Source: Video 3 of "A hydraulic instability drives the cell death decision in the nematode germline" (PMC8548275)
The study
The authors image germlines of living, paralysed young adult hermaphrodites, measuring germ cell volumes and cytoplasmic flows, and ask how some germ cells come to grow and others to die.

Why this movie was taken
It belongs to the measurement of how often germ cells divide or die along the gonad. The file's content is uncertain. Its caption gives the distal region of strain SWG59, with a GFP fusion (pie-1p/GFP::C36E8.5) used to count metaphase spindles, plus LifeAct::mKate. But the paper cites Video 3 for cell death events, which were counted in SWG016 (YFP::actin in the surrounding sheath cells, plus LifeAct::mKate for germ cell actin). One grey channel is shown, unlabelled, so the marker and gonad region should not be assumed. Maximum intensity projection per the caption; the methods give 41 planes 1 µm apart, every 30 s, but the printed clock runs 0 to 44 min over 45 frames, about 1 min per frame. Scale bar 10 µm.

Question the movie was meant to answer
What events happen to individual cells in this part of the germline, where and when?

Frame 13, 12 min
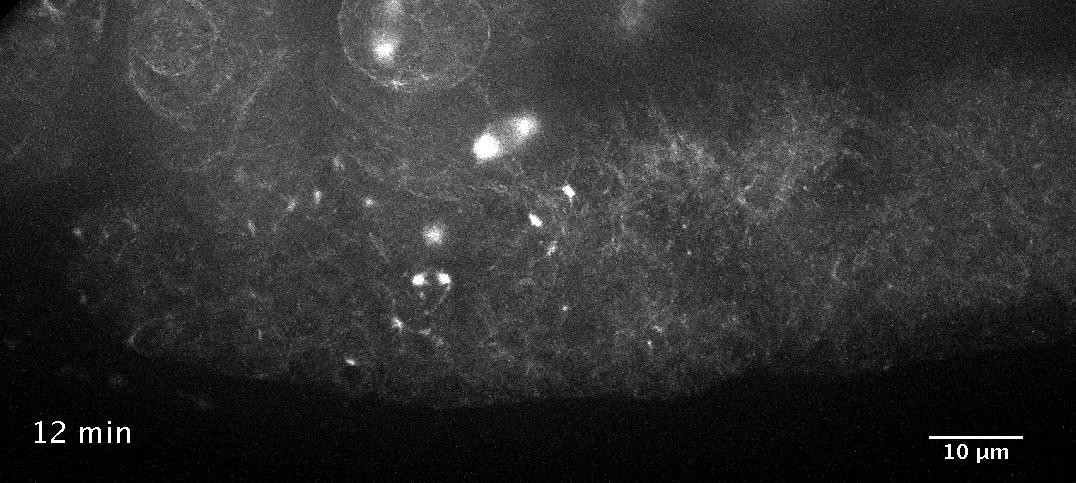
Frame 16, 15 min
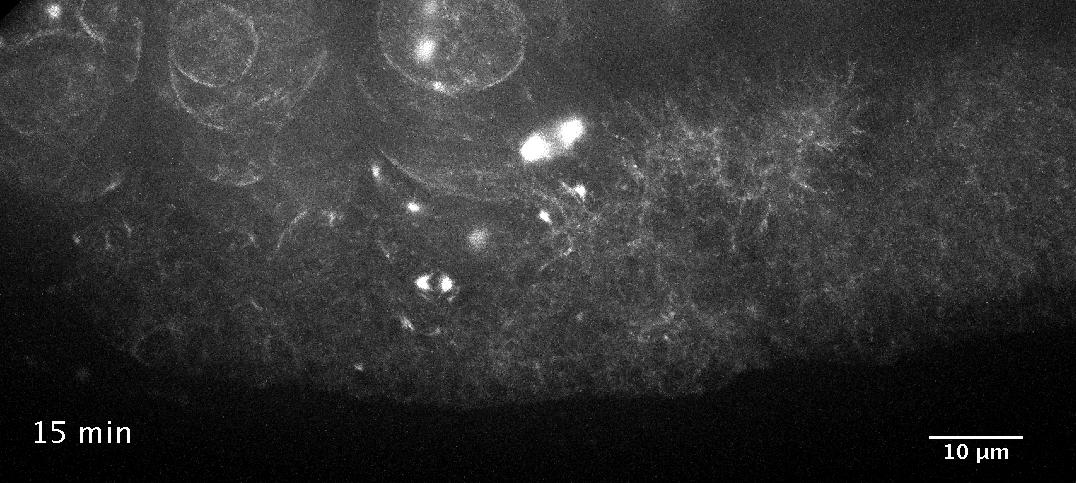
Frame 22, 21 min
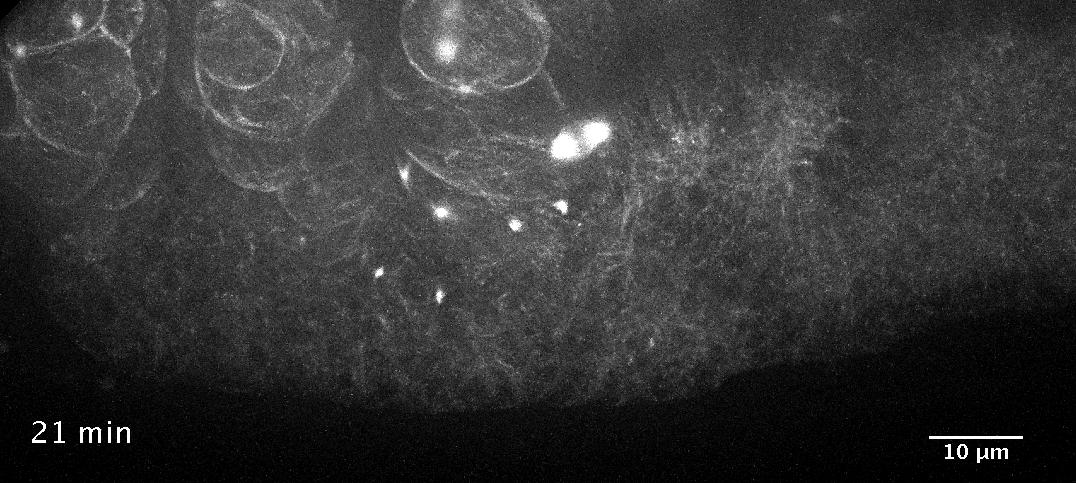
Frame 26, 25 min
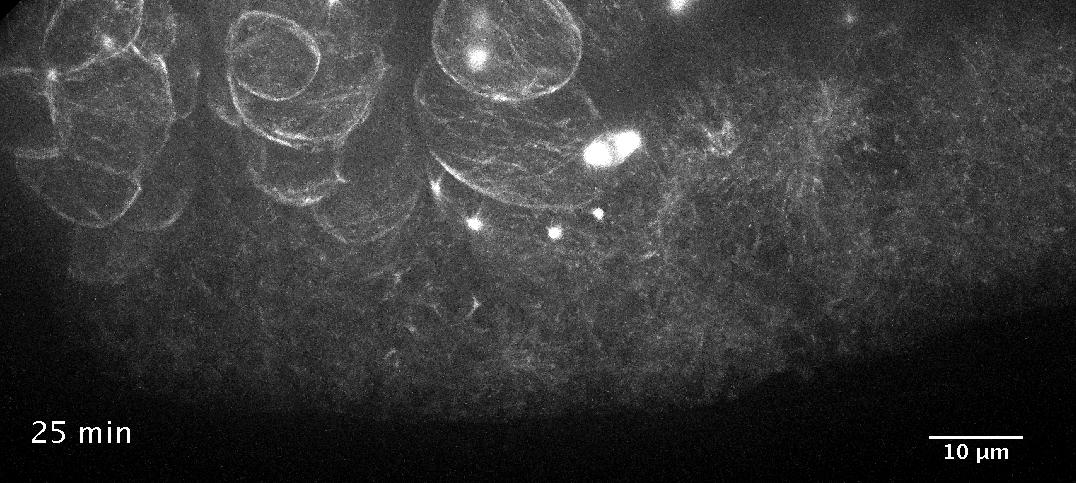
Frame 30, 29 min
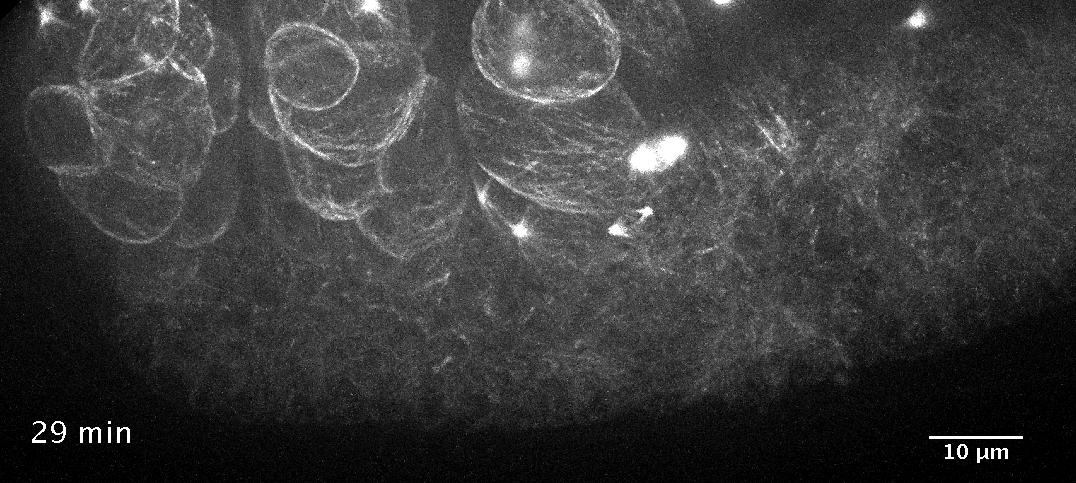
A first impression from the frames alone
An embryonic-type spindle stays in a metaphase-like state for about 33 min. Seen: the two large poles draw together by about frame 12, fill with tubulin, and never separate to the end; a thin dim band divides two bright halves from about frame 17. Known: early worm embryonic mitoses go from envelope breakdown to anaphase in minutes. Inference: aligned chromosomes exclude tubulin and the cell is arrested at metaphase. Another large pair separates normally at 2-4 min, so the preparation did not block anaphase from the start. Hypoxia in the mounted, paralysed mother, light damage, or checkpoint signalling could each cause the hold.

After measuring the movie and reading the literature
Embryo cell fails to pull its spindle apart
In one mounted, paralysed worm, a dividing cell that seems to lie in an embryo next to the gonad builds its division spindle but does not pull it apart for over half an hour, although three other spindles in the same view separated within the first 18 minutes.

What cannot be tested comes first. Chromosomes are unlabelled, depth is lost in the projection, and neither oxygen nor light dose is known. So 'metaphase' is read from spindle shape and the cause is open. The evidence is one animal and one large spindle.

A blastomere entering mitosis should finish within minutes. Here two large centrosomes sit 7-8 µm apart until frame 7, draw together, and tubulin fills the gap by frame 10. From about frame 16 the spindle is compact, with two bright halves and a dim central band, and it stays that way to the last frame: no separation for at least 33 min. It is not static, as the first reader implied; its outer length falls from 7.5 to 5.6 µm.

The movie holds its own controls. Three other pole pairs separate: one embryonic and one germline pair at frames 3-4, and a germline pair at frames 17-18 after about six minutes of a compact spindle. The measurement thus detects anaphase when it occurs. A second, smaller spindle, compact from frame 29, never separates in the remaining 16 frames. I could follow no pair that began separating after frame 18, but this is not a full census.

The large spindle keeps a nearly fixed offset from a spot inside the third group of round cells over frames 18-45, while the smaller stalled spindle drifts by 70 pixels against the same spot. I infer that the large one is embryonic and the smaller probably germline. Fig. 1 of the paper shows embryos lying beside the distal gonad. The fusion C36E8.5 is beta-tubulin TBB-2 (established knowledge).

A failing preparation is the simplest shared cause. After 30 min without oxygen, 36% of mitotic blastomeres are in metaphase and none in anaphase; normal mitosis takes about 7 min. But anoxia was reported to thin microtubules within 30 min, whereas this spindle stays bright and embryo microtubules become clearer, perhaps partly from focus. Germline anaphase was also still possible about five minutes after this spindle became compact, and no late embryonic separation is available for comparison. I therefore put oxygen shortage at 0.4, with light damage and a private checkpoint hold as live rivals.

The paper counted metaphases per imaging time, plots the rates in Extended Data Fig. 1c, and I found no mention of stalls or embryonic spindles. Two other movies cannot test it. What remains new is a single live, in-utero example of a known kind of arrest.

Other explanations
(a) Light damage from repeated 41-plane stacks (about 0.25). For: stalls appear during imaging. Against: nothing decisive; the needed dose series cannot be run.
(b) A checkpoint hold private to this cell, from an attachment error (about 0.15). For: one large spindle only, and germline anaphase was still possible at frames 17-18, after this spindle had already been compact for about 5 min. Against: a second spindle stalls too.
(c) Anaphase hidden by projection or tilt (about 0.08). For: the axis turns and the length falls, and z is absent. Against: two pole masses and a central dim band persist and no daughter asters or new border were seen to frame 45.
(d) Two halves from different cells (about 0.03). Against: both poles are followed from frame 1, converge, and tubulin fills the gap.
(e) Clock error: at the methods' 30 s the hold is still about 17 min. The germline control's 6 min matches the published mean under 6 min, favouring the printed clock.
(f) Saturation: it hides any late plate but does not explain lack of elongation.

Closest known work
PMC1343549 (opened) is nearest: embryos in anoxia hold in interphase, prophase and metaphase with no anaphase at 30 min, needing SAN-1. Same: blastomeres, metaphase without anaphase, time scale. Differs: measured anoxia, fixed embryos with DNA and checkpoint stains, reduced microtubules. Left as new: one live, in-utero, tubulin-only example with a bright, slowly shortening spindle, cause unknown.
PMC11706408 (opened): germline stem cell mitosis in tetramisole-mounted worms, mean under 6 min, up to about 25 min in daf-2 mutants. Differs: no embryos, delays resolve.
PMC13104992 (opened): checkpoint delay with monopolar spindles in two-cell embryos. Differs: bipolar spindle here.
PMC2265278 (abstract only): checkpoint genes in embryos.

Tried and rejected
Late pole distance and midzone ratio: dropped, poles saturate. Outer length at threshold 130: noisy because neighbours merge, so threshold 235 is quoted. Phase correlation of the germline: exactly zero vertical shift, a sign of fixed-pattern noise, not used. Falling spot count (25 at frame 1 to 6 at frame 19, outside the embryo strip): no longer used as evidence of arrest, because focus and brightness change, and the later census gives 9 at frames 18-29 and 12-13 at frames 33-45, with cortex false positives. The bright spot with a faint partner in the top round cell (frames 10-45) may be another stalled spindle, but it is blurred and near the frame edge; not counted. One tracked pole of the second stalled spindle was lost at frame 30 in a check (weak score 36); the hand-checked peaks of a check were used there. Searches for in-utero arrest in mounted mothers and for germline anoxia gave no direct match.

